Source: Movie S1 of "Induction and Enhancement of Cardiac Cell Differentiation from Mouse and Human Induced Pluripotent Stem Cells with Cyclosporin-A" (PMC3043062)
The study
The authors work on turning mouse and human induced pluripotent stem cells (iPSCs) into heart muscle cells in culture, and test what the drug cyclosporin-A does to this process. For human cells, clumps of undifferentiated iPSCs are placed on END-2 cells, a visceral endoderm-like supporting cell line, and left to differentiate.

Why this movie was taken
It belongs to the basic description of the human co-culture method and matches the still in Fig. 2A. It shows one human iPSC-derived colony on day 12 of co-culture (END2-d12), the day on which colonies were scored by microscope. The line is 253G1 (made without c-Myc) unless stated otherwise; the caption does not name it. Cyclosporin-A treatment is not mentioned for this colony. It is a single transmitted-light view with no fluorescent marker, so colour carries no molecular information. No clock or scale bar is printed; frame interval, duration and magnification are not given.

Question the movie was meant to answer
Does a colony formed under these conditions show any activity of its own, and if so, where and with what pattern in time?

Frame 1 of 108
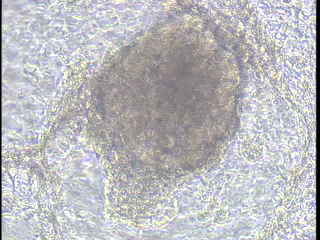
By day 12 on END-2 cells, the human iPSCs have built a compact, multilayered colony: its core is so many cells thick that it blocks most of the transmitted light. A thinner, more translucent lobe extends from one side, and bands of cells run from the colony's flanks into the surrounding flat layer, so the tissue appears anchored to its substrate. That layer is probably mostly END-2 cells with some iPSC-derived outgrowth; without a marker the two cannot be separated, and cardiomyocytes cannot be identified by appearance.

In other work, END-2 cells secrete factors and alter the medium in ways that favour mesoderm and then heart muscle. Young human cardiomyocytes depolarise spontaneously, through membrane pacemaker currents and calcium release from internal stores. Calcium entry triggers further release, calcium binds troponin, and actomyosin shortens the cell; gap junctions spread excitation so that coupled cells contract together. The movie tests whether this colony does so. Rhythmic shortening that recurs at one site would indicate working cardiomyocytes, whereas slow drift would suggest crawling or passive movement.

This single frame shows an intact, attached colony but cannot tell whether it is resting or mid-contraction, so it serves as the reference shape. The colony's margins, the lobe and the anchoring bands are where any pull should show best.

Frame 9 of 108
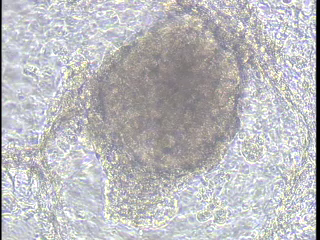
The colony sits quiet for most of this interval, then part of it moves abruptly. The core, lobe and anchoring bands hold their shape until the last step, when the deep tissue of the core beside the lobe shifts and its texture rearranges. The border between core and lobe becomes a sharper, rounder crease. The lobe's free edge, the core's far margin and the surrounding cell layer stay essentially in place, so stage or focus drift is an unlikely cause.

A still period broken by a fast, local deformation fits the start of a contraction better than crawling, which would build up gradually. Probably a cluster of coupled cardiomyocytes in this part of the core has just fired, and calcium-triggered shortening is pulling on passive neighbours. The thick tissue hides individual cells, so the source could lie deeper. One movement cannot establish a beat: relaxation to the resting shape and repetition at this site are still needed. The first frame now looks like the resting state.

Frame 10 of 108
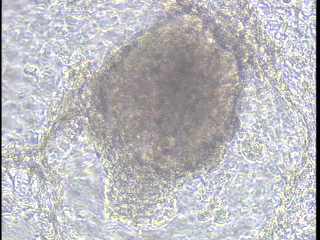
The colony's contraction is growing and has spread through the whole colony within one frame. The lower core, which first jerked away from the lobe, has reversed and now moves toward it, while the lobe begins to move toward the core. The flank that bears the band is drawn inward, the far margin is pulled in abruptly, and the rounded cell cluster just beyond that margin slides along it. Movement falls off with distance and is barely detectable in the flat layer far from the colony, so this is not stage drift. Smeared grain in the core and lobe fits tissue moving during the exposure.

Probably cardiomyocytes in the core fired first and excitation reached the rest of the colony almost at once through gap junctions, although passive pulling through cell junctions and matrix would also move the lobe, band and nearby cells. The softened crease between core and lobe comes while displacement is still increasing, so it does not mark relaxation. The reversal in the lower core suggests that one muscle region shortened before its neighbours and was then pulled the other way.

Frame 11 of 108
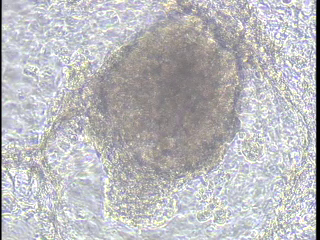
The colony is still contracting, though more slowly, and is nearing full shortening. The band-bearing flank and the lobe both move further inward, the upper core shifts further toward the far margin, and the lower core continues toward the lobe. The lower core and lobe therefore approach each other at their shared border. The far margin, already pulled in one frame ago, now holds its new position. Grain in the lobe is crisp again, as expected when cells slow down.

This order, with the far margin settling first and the lobe and flank still travelling, suggests that the colony does not shorten everywhere at the same moment. Conduction delay between groups of cardiomyocytes could do this, as could slack in the softer tissue that has to be taken up before it moves; one or two frames cannot separate them. In human iPSC-derived cardiomyocytes, calcium entering through L-type channels triggers further release from internal stores (PMC3069979), and actomyosin shortens for as long as that calcium stays bound. No part of the core, flank or lobe has yet moved back toward its resting position.

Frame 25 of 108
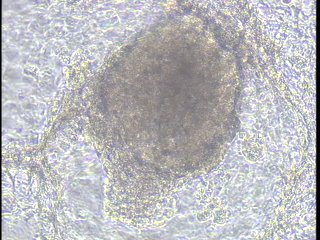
The colony stays contracted. Its tissues reach their greatest displacement around frame 17 and then hold close to it: the band-bearing flank remains drawn in, the lobe stays shifted toward the core, and the far margin stays pulled inward. Most tissue is displaced by only 1-2% of the core's width. By frame 25 the colony as a whole has crept back by less than a tenth of that displacement, with somewhat more return at the far margin and in the lower core than at the flank and lobe. The apparent stillness is therefore held tension and not rest; the resting shape of frames 1-8 has not returned.

A fast pull followed by a long plateau fits cardiomyocytes whose calcium stays high enough to keep actomyosin engaged, perhaps because their action potential is long or calcium is removed slowly. A viscous mass of non-muscle cells that recoils slowly could lengthen the hold as well. Calcium and voltage are not measured, so the two cannot be told apart. Crawling would not produce an abrupt pull and plateau, but a reversible beat still needs the tissue to come back.

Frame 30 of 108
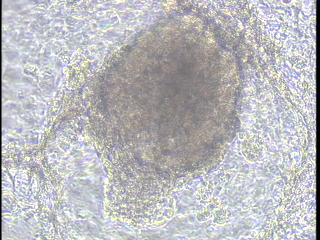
The colony is still contracted, but its far margin has begun to let go. That margin, and the rounded cluster beyond it, have moved more than halfway or about halfway back toward their starting positions, and the lower core is also easing away from the lobe. The band-bearing flank, the upper core and the lobe keep about nine-tenths of their displacement. The resting shape has therefore not returned overall; tension is fading in one region first.

Probably the cardiomyocytes nearest the far margin and in the lower core are the first to clear calcium and release actomyosin, while those pulling the flank and lobe remain engaged. In human iPSC-derived cardiomyocytes, pumping calcium back into internal stores by SERCA supports each transient (PMC3069979), but calcium is not seen here. Because these regions were also among the earliest to move or settle at the onset, an earlier start could explain part of their earlier release. Weaker muscle there, losing out to stiff surrounding tissue as force declines, would look similar.

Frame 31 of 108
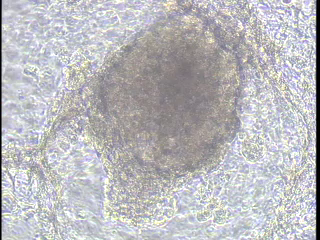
The colony is relaxing, not firing again. The far margin and the rounded cluster beyond it continue outward, having recovered most of their inward shift, and the lower core moves further back from the lobe. The flank and lobe have only begun to return and remain largely displaced. Texture changes across the colony and in the flat layer at the same step, so part of the abrupt difference is a video-compression refresh; the direction of movement, continuing a return already under way, is the better guide.

The movement is therefore the release phase of the contraction that began at frame 9, after a hold of about 20 frames. Probably actomyosin force is falling first on the far side of the core, where stretched neighbours and matrix pull the margin back out. A fresh contraction should draw the flank and far margin inward together, as at the onset, and neither does so here.

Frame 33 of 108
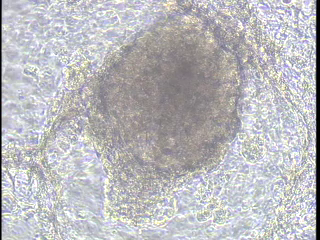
The colony is relaxing unevenly, with its far side ahead of the rest. The far margin has come back and moved slightly outward beyond its resting position, so its small bulge looks fuller; the cluster beyond it has also slid past its starting place. The lower core is close to its starting position, whereas the band-bearing flank and lobe keep over half of their displacement and the upper core keeps most of it.

The outward excursion of the far margin probably arises because muscle there has let go while tissue elsewhere is still contracted. The upper core remains shifted toward this margin, so the displaced mass may push the slackened wall outward. This is a mechanical inference: pressure and force are not measured. The same early release could reflect a shorter action potential or faster calcium removal in the far-side cells. The colony has not finished its beat, and the remaining flank, lobe and upper-core tissue still has to return.

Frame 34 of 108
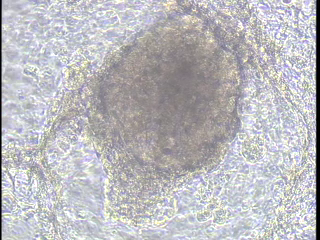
The colony is now in the fastest part of its relaxation. The upper core, which had held most of its displacement, starts back away from the far margin, and the band-bearing flank and lobe continue toward their original places. Across the colony, somewhat over half of the peak displacement remains. The far margin is still slightly outside its resting position.

The beat that began at frame 9 therefore rises within about three frames, holds for about twenty, and then releases first on the far side and later at the upper core, flank and lobe. Probably actomyosin has now disengaged in most of the muscle, and stretched cells and matrix supply the recoil. Wider return without any new inward pull supports one long contraction instead of a second firing. Movement reports mechanics only: in other human iPSC-derived cardiomyocytes, contraction starts after calcium has begun to rise and tends to fall slightly before calcium does (PMC5754453), but calcium is invisible here.

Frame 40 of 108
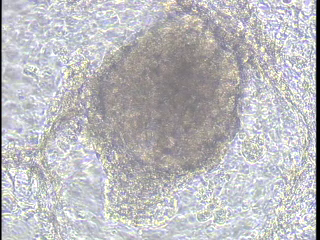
The colony completes most of its relaxation here. The band-bearing flank spreads back outward, the lobe returns away from the core, the upper core moves back from the far margin, and that margin settles inward from its brief outward excursion. By frame 37 about a quarter of the peak displacement remains, and by frame 40 about a fifth. The patches and strands again match the resting shape of the first frames much better than the contracted shape.

This is the return stroke that shows the first contraction was reversible. A rapid pull, a long hold and recovery toward the same shape fit cardiac muscle much better than crawling or a one-way collapse. Half the peak displacement lasted about 25 frames. The slower final approach probably reflects passive recoil of non-muscle cells and matrix after most actomyosin has let go, though low residual tension could contribute. Electrical firing and calcium remain inferred.

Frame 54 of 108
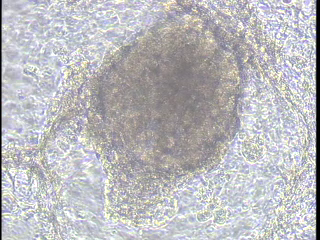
The colony is at rest, with only a slow last recovery toward its original shape. The flank, lobe and upper core drift back by very small amounts, until about a tenth of the peak displacement remains. The far margin has stopped moving. No tissue is drawn inward, so there is no new contraction.

The colony now nearly matches the shape it had before the first beat, which closes one full cycle of pull, hold and return. The long, fading tail is what stretched cells and matrix would produce as they creep back after the muscle has relaxed, although a little lasting tension would look similar. In spontaneously active cardiomyocytes generally, membrane and calcium pacemaker processes carry the cell back toward threshold during such a pause, but nothing here reports either. One complete beat shows reversible activity, not yet a rhythm; that needs another onset at the same site.

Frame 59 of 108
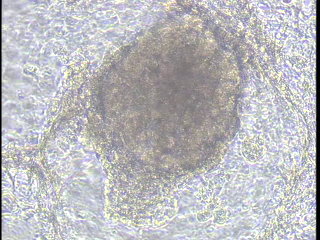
The colony stays at rest, with no second contraction. In the core beside the lobe, the patches keep their position and spacing, and the flank, far margin and lobe edge stay in register; the remaining displacement from the first beat shrinks by only a trace. Small changes in grain without displacement are no larger than flicker.

The tissue has now been back near its resting shape for about 20 frames, almost as long as it was contracted. Probably the cardiomyocytes are between beats. Because only one onset has been seen, at frame 9, there is no interval to compare with and the pause cannot be called late. A slow pacemaker and activity that has stopped would look the same at this point. If the colony beats rhythmically, its period must exceed the 50 frames already elapsed since that onset.

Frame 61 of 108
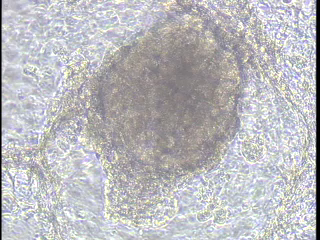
The colony remains at rest, and this change is not a second contraction. Fine grain changes across the core, the flank band and even the flat cell layer well away from the colony. Yet the rounded cell beside the band, the corner where flank meets lobe, the far margin and the lobe's free edge stay in place. Cardiomyocyte shortening should displace connected tissue most near its source, as it did at the first beat, whereas texture changing everywhere without movement fits a video-compression refresh. A very small pull hidden in the thick core cannot be excluded.

The same kind of refresh accompanied the release at frame 31, exactly 30 frames earlier, but there the core and far margin moved in a consistent direction over several frames. Here nothing follows from the change, so the resting phase continues and one complete contraction cycle remains the evidence for activity.

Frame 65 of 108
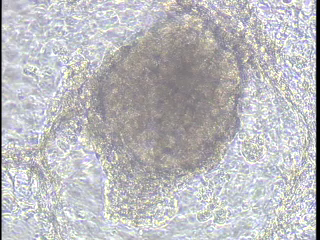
The colony starts its second contraction. It stays at rest through frame 64; then, in one step, the lower core beside the lobe jerks away from the lobe, toward the thick centre, as it did at frame 9. A curved, sharper crease forms along the core-lobe border. The lobe's free edge, the far margin, the flank and the surrounding layer still hold their places, so movement begins inside the core and not from a shift of the whole dish.

The same place and direction in two onsets 56 frames apart make a chance jolt unlikely. Probably the same coupled cardiomyocytes have reached threshold again, and calcium-triggered shortening is drawing on their neighbours; a deeper source could be hidden by the thick tissue. Between the two onsets the colony contracted once, relaxed and rested, with no intervening beat visible. One interval cannot tell whether the pacing is regular. Texture refreshes alone do not explain this, because the displacement is local and directed.

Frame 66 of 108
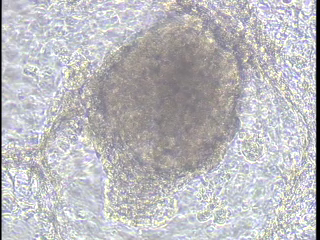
The colony's second contraction is building rapidly and spreading, in the same order as the first. The lower core reverses to move toward the lobe; the far margin is pulled in almost fully, and the rounded cluster beyond it slides along the margin. The band-bearing flank, the band and the lobe have covered roughly a third to over half of the distance they moved in the first beat. The crease between core and lobe fades and grain smears while this displacement is growing, so fading of the crease marks motion and not relaxation.

The repeated sequence, inner core first, far margin next and lobe, flank and upper core a little later, supports one coupled muscle network used in both beats. Excitation spreading through gap junctions and stiffness transmitting the pull at different speeds could both create this order, and each step lasts only about one frame. The flat layer far from the colony moves very little, so most of the force stays within the colony and its immediate attachments.

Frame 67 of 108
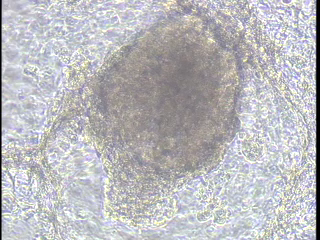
The colony is completing the upstroke of its second contraction. The flank and lobe move further inward, the upper core shifts strongly toward the far margin, and the lower core moves toward the lobe, while the far margin already holds its pulled-in position. Overall displacement is now close to nine-tenths of the peak reached in the first beat. Crisper grain at the lobe fits tissue that is slowing as it nears full shortening.

No region has started back, so calcium removal and recoil are not yet visible consequences. The matching pattern of displacement in the two beats means that the same cells probably shorten against the same anchors each time. The lobe and lower core approach each other at their border, and the flank is drawn into the core; the lobe is thus carried with the contraction, although this does not show whether it contains muscle. Whether the colony will again hold its tension remains to be seen.

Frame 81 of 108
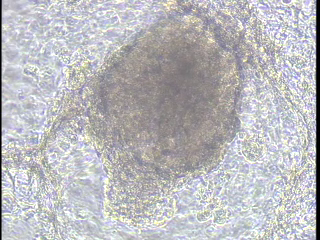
The colony has again reached full contraction and is holding it. Displacement peaks around frame 72, with the flank drawn in, the lobe shifted toward the core and the far margin pulled inward, and the tissue then creeps back by only about a tenth by frame 81. The far margin and lower core have eased more than the flank, lobe and upper core. The shape matches the plateau of the first beat and not the resting shape of frames 54 or 64.

The stillness is therefore sustained tension, and the plateau is a reproducible part of this colony's beat. Sustained calcium in the cardiomyocytes could keep actomyosin engaged; slow mechanical recoil of a thick, mixed tissue could extend it. The close match in strength and shape between beats suggests that the muscle recovered during the rest, but neither calcium nor voltage is recorded. The two onsets, at frames 9 and 65, give one interval of 56 frames; another beat is needed to test regularity.

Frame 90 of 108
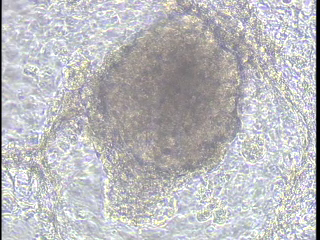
The colony begins to relax from its second contraction, again from the far side. By frame 86 the far margin and the rounded cluster beyond it have returned more than halfway, and by frames 89-90 both have gone slightly past their resting positions; the margin's small bulge looks rounder and a curved crease appears just inside it. The lower core has come almost back, while the lobe and flank are partway there and the upper core still lags. About two-thirds of the colony's peak displacement remains.

This reproduces the release that began near frame 30, so the rounder bulge marks relaxation and not another firing. Probably muscle at the far margin lets go first, and tissue still shifted toward that margin pushes its slackened wall outward. An earlier end to calcium elevation in these cells, or simply weaker muscle, could explain the order. No inward pull of the flank or far margin accompanies the change.

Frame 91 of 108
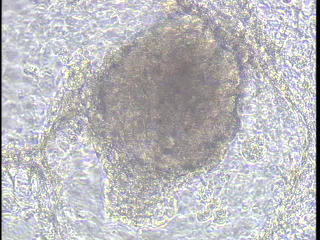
The colony is in rapid relaxation from its second contraction. The upper core starts back from the far margin, the flank spreads outward and the lobe withdraws from the core, leaving about half of the peak displacement. The far margin, which had moved outward past its resting position, begins to settle back, so its bulge is less sharply folded and the crease inside it fades.

Part of the change in grain, including that in the flat layer, is probably a compression refresh, since it falls on the same 30-frame spacing as frames 31 and 61. The direction of tissue movement, however, continues the return already seen before this frame. Probably most of the muscle has now released its actomyosin and elastic recoil is carrying the tissue back. Half-relaxation comes about 56 frames after that of the first beat, matching the spacing of the two onsets and suggesting that the contraction lasted equally long both times.

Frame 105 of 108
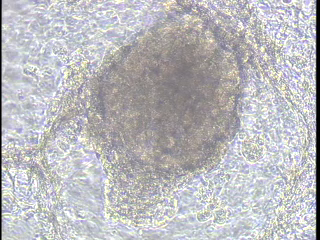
The colony finishes relaxing and comes to rest. The flank, lobe and upper core return quickly at first, so that about a quarter of the peak displacement remains by frame 94, and then creep back more slowly, leaving about an eighth by frame 105. The rounded cells at the band-bearing flank spread again, and the far margin settles at its resting position. The shape now matches that of frames 1 and 54.

The second beat has therefore completed the same cycle as the first: a fast pull, a hold, an uneven release and a slow tail. Probably cardiomyocyte force is gone by the fast phase, and the tail is passive recoil of stretched cells and matrix. No separate twitch interrupts the return. Two complete, closely matching contractions give strong evidence of repeated activity by the colony itself, although the single onset-to-onset interval cannot show regularity and movement alone does not report calcium or voltage.

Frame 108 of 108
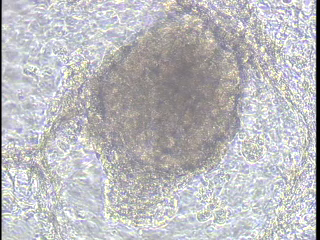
The colony ends the movie at rest, with no third contraction. The strands inside the band-bearing flank, the patches beside the lobe and the far margin hold their positions through frame 108, close to the shape before each beat.

The colony has contracted twice, with onsets at frames 9 and 65, and relaxed fully or nearly so each time. Each beat begins in the lower core beside the lobe, spreads through the colony within two or three frames, holds, and releases first on the far side. At least half the peak displacement lasts about 25 frames. Nearby band and flat-layer cells are tugged a little, and distant ones barely move. Spontaneously firing, coupled cardiomyocytes are the likely source, although cell identity, calcium and voltage are not measured. Only 43 frames have passed since the second onset, fewer than the 56 between the two, so the absence of another beat does not argue against a rhythm.

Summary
By day 12 on END-2 cells, the human iPSCs have built a thick, anchored colony that contracts on its own. It makes two complete, closely matching beats. Each starts inside the lower core beside the lobe (frames 9 and 65), spreads through the colony within two or three frames, and peaks around frames 17 and 72. The band-bearing flank, far margin and lobe are drawn in, and the lower core and lobe approach each other at their border. The colony then holds its contracted shape and relaxes at about frames 30–40 and 86–95, the far margin first. It rests between beats and at the end, with a slow tail of recovery. Probably, coupled cardiomyocytes depolarise spontaneously, calcium triggers actomyosin shortening, and junctions and matrix carry the pull to the flanks. The texture changes at frames 31, 61 and 91 include compression refreshes and are not beats.

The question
Yes, the colony shows repeated, reversible movement of its own. Both beats follow the same order and reach nearly the same size, with most tissue shifting by 1–2% of the core's width. Movement is strongest in the core, flank and lobe; the band and nearby cells are tugged less, and the distant layer hardly moves, which argues against stage drift. Visible motion begins in the lower core, but a deeper source could be hidden. Onsets are 56 frames apart, half-relaxations about 56 frames apart, and at least half the peak displacement lasts about 25 frames each time. With one complete onset-to-onset interval, regularity cannot be judged, and without frame timing no rate follows. Elsewhere, about 60% of iPSC colonies on END-2 cells contracted regularly by day 12 (PMC5644063), so the cardiac reading is plausible; movement alone does not identify the cells.

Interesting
First, the contracted shape persists for almost half the cycle. This could reflect long action potentials and slow calcium removal in young cardiomyocytes, or slow recoil of thick mixed tissue. I am confident of the hold, because it repeats and the tissue creeps during it, so the frames are not frozen; the dissociated colony in the study's Movie S2 also stays displaced for about half of each cycle. I have low confidence in the cause. High-speed imaging of motion, calcium and voltage together would separate the two.

Second, the far margin is pulled in early, releases about five frames before the flank, and briefly moves outward past its resting position, in both beats. Far-side muscle may fire earlier or have a shorter contraction, and tissue still shifted toward it may then push the slack wall outward. I am fairly confident of the release order and less so of the onset order, which spans only one or two frames. Mapping voltage across the colony, then pacing it from each side, would distinguish conduction order from local differences in duration.

Third, the lobe moves with the core, its free edge nearly as far as its middle, while displacement fades along the band and into the flat layer. The lobe may contain coupled muscle or be dragged as a unit; the band is probably a passive tether. I have moderate confidence in the movement and low confidence in the mechanism. Calcium imaging across the border with staining for cardiac troponin T and connexin 43 would test the lobe, and cutting the band with a laser while tracking recoil and calcium would test the tether.

